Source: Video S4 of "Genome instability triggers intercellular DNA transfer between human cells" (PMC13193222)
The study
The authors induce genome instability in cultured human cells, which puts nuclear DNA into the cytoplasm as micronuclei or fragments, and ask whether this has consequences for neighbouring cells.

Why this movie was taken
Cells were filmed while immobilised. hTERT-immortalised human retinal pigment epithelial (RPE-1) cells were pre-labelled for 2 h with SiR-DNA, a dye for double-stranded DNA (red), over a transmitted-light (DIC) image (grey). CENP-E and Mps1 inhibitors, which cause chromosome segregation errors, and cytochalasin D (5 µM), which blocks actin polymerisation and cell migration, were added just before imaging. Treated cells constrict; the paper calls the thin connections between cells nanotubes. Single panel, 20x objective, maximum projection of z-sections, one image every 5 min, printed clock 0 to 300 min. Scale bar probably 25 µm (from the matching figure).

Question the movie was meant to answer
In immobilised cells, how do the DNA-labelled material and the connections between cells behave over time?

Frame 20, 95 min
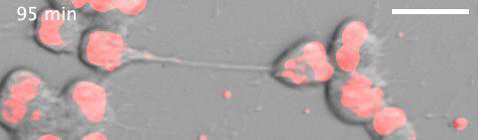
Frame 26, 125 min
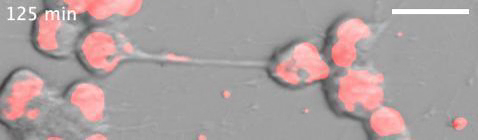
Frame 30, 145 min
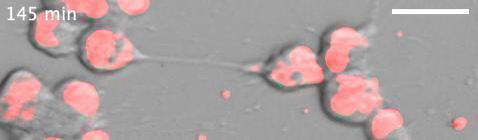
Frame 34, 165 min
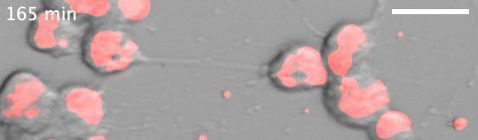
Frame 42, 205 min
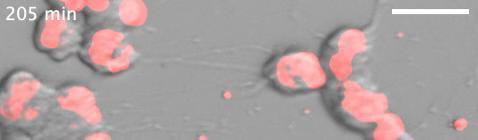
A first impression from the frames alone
The tube may empty into the recipient like a retracting process, carrying the DNA with it. At 125 min the tube is thick along its length. At 135 min it is faint behind the DNA-positive body, swollen around it and still thick ahead of it. By 145 to 150 min the whole tube is thin and the last cone is being absorbed into the recipient. This looks like the retraction bulb of a withdrawing process that leaves a membrane thread behind. My notes treated the body as cargo moving through a persistent open tube. An alternative is that cytoplasmic continuity was lost at the donor's neck after the body cleared it, so the tube's contents, DNA included, were withdrawn into the recipient. Direction would then depend on which neck closes first, not on motors or on which cell holds more fragments. Visible asymmetric emptying is seen; neck closure and the driving force are inference.

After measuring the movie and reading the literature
DNA crosses inside a moving swelling
In one filmed event, DNA crosses to the next cell inside a larger moving swelling, and near the donor the connection left behind is about as faint as it was an hour earlier, so what looks like a process tearing loose and emptying may be a temporary filling that passes through.

What cannot be tested comes first: these movies have no cytosolic dye, no motor inhibitor and only 5 min sampling, so the cause of the movement is open. What follows rests on one event.

When cytochalasin D rounds these cells up, thin connections are left between them, and here a piece of DNA crosses one. The first reader saw the tube empty behind the DNA and proposed that the donor's neck had closed and the contents were withdrawn into the recipient.

The picture is real. At 125 min the tube is thick from donor to DNA; at 130 min a thin stretch opens behind the body; at 135 min the donor cone has pulled back and a faint thread remains; by 150 min the last cone is in the recipient. The DNA sits in a swelling whose rear edge lies 6-8 µm behind it in 4 of 4 frames. It travels at about 1.3 µm/min after a slow creep. The reader's refuting case, cargo outrunning the emptying front, is not seen.

Two measurements weaken the mechanism. The tube did not start thick: near the donor its contrast was 3.3 at 5-55 min, 6.4 at 75-115 min and 3.4 after passage. And at 125 min the DNA had already advanced while the tube behind it was still thick. One measurement favours the reader: the 2 segments farther from the donor end 0.8-0.9 units lower than they began.

Other movies divide. In S3 a swelling without DNA label crosses at about 0.43 µm/min, dimmer behind than ahead at 360-385 min but the reverse at 340-345 min; the line then returns to baseline. In S7, membrane-labelled and without cytochalasin, the tube is equally bright on either side of the DNA droplet, remains after the droplet reaches the recipient, and is at most slightly dimmer. Asymmetry thus appears in 2 of 3 crossings. S1 shows true loss of one attachment: the tether releases and its stub, DNA inside, is withdrawn, but the DNA was already at the recipient end.

My reading, about 50%, is that a swelling, inferred to be cytoplasm, slides along a tube that had temporarily filled and then thins again. Neck closure stays possible at about 22%, motors as main cause at about 20%.

The paper shows this event in Fig. 1B and speeds in Fig. 1E. It leaves stochastic versus motor-driven movement open and says nothing I found about tube width. Theory of bodies in tubes makes a swelling around cargo ordinary. A cytosolic marker photobleached behind the swelling, imaged every few seconds, would decide.

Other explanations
1. First reader's version: the donor neck closes and the tube then empties into the recipient, which sets direction (about 22%). For: thinning starts near the donor, the cone pulls back, there is one rear edge, and contrast in 2 of 3 tube segments ends lower than before. Against: the fast advance had begun by 125 min with the rear still thick (5 min sampling cannot fix the order within a frame); near the donor the thread matches its pre-filling state; no clear depletion ahead. Continuity cannot be tested in DIC.
2. True rupture and elastic withdrawal of a recipient-side process (about 6%). For: S1 does this: the tether lets go at its lower end by about 130-135 min and the DNA-bearing stub withdraws, but the DNA was already at the recipient end before rupture. Against: here a thread spans the gap after passage, though DIC cannot show that it is one unbroken membrane.
3. Motors pulling the DNA or the whole swelling (about 20% as the main cause; could also power the best reading). For: the paper finds microtubules in these tubes under cytochalasin D. Against only the DNA-alone form: the swelling extends 6-8 µm behind the DNA centroid. No motor test exists here.
4. Focus, drift or display artefact (about 2%): static debris stable and neighbouring background 1.1-2.2 throughout.

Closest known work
Nearest: PMC13193222 (source, opened): the same event, DNA transfer and speed. What is left as new is small: the swelling's constant lag behind the DNA, and the thin-thick-thin course of the tube, in one event.
PMC6334941 (opened at passages): theory of a solid body moving in a narrower membrane tube that wraps around it; leading and trailing tube radii nearly equal, as in S7. Differs: no larger swelling, no filling and thinning, not cells.
PMC11900186 (search abstract only): tension-driven bulging of retraction fibres; bulges on tubes, but not transfer between cells.
PMC5833423 (abstract only): mitochondria in nanotubes at 17.5 nm/s (about 1.05 µm/min), close to the 1.3 µm/min here; organelles, not DNA.
PMC6174351 (abstract only): asymmetric abscission gives the midbody to the opposite daughter; resembles the one-neck-decides idea, but in cytokinesis.
Six searches gave no report of DNA entering a cell by one-sided emptying of a nanotube; they cover titles and abstracts only.

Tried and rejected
A fixed-line crop missed the tube in the first montage and was replaced by kymographs along the tube. A simple DIC threshold could not define the rear before 130 min or the front once it merged with the recipient, so only the rear edge at 130-145 min is used. Recipient-edge tracking is distorted when the swelling arrives and is not used. Thread position after about 210 min jumps between neighbouring lines, so late persistence is not measured. S7 speed is not quoted because the field shifts and frames are repeated five times. S3 peaks before 340 min jump between features and were not used for speed.

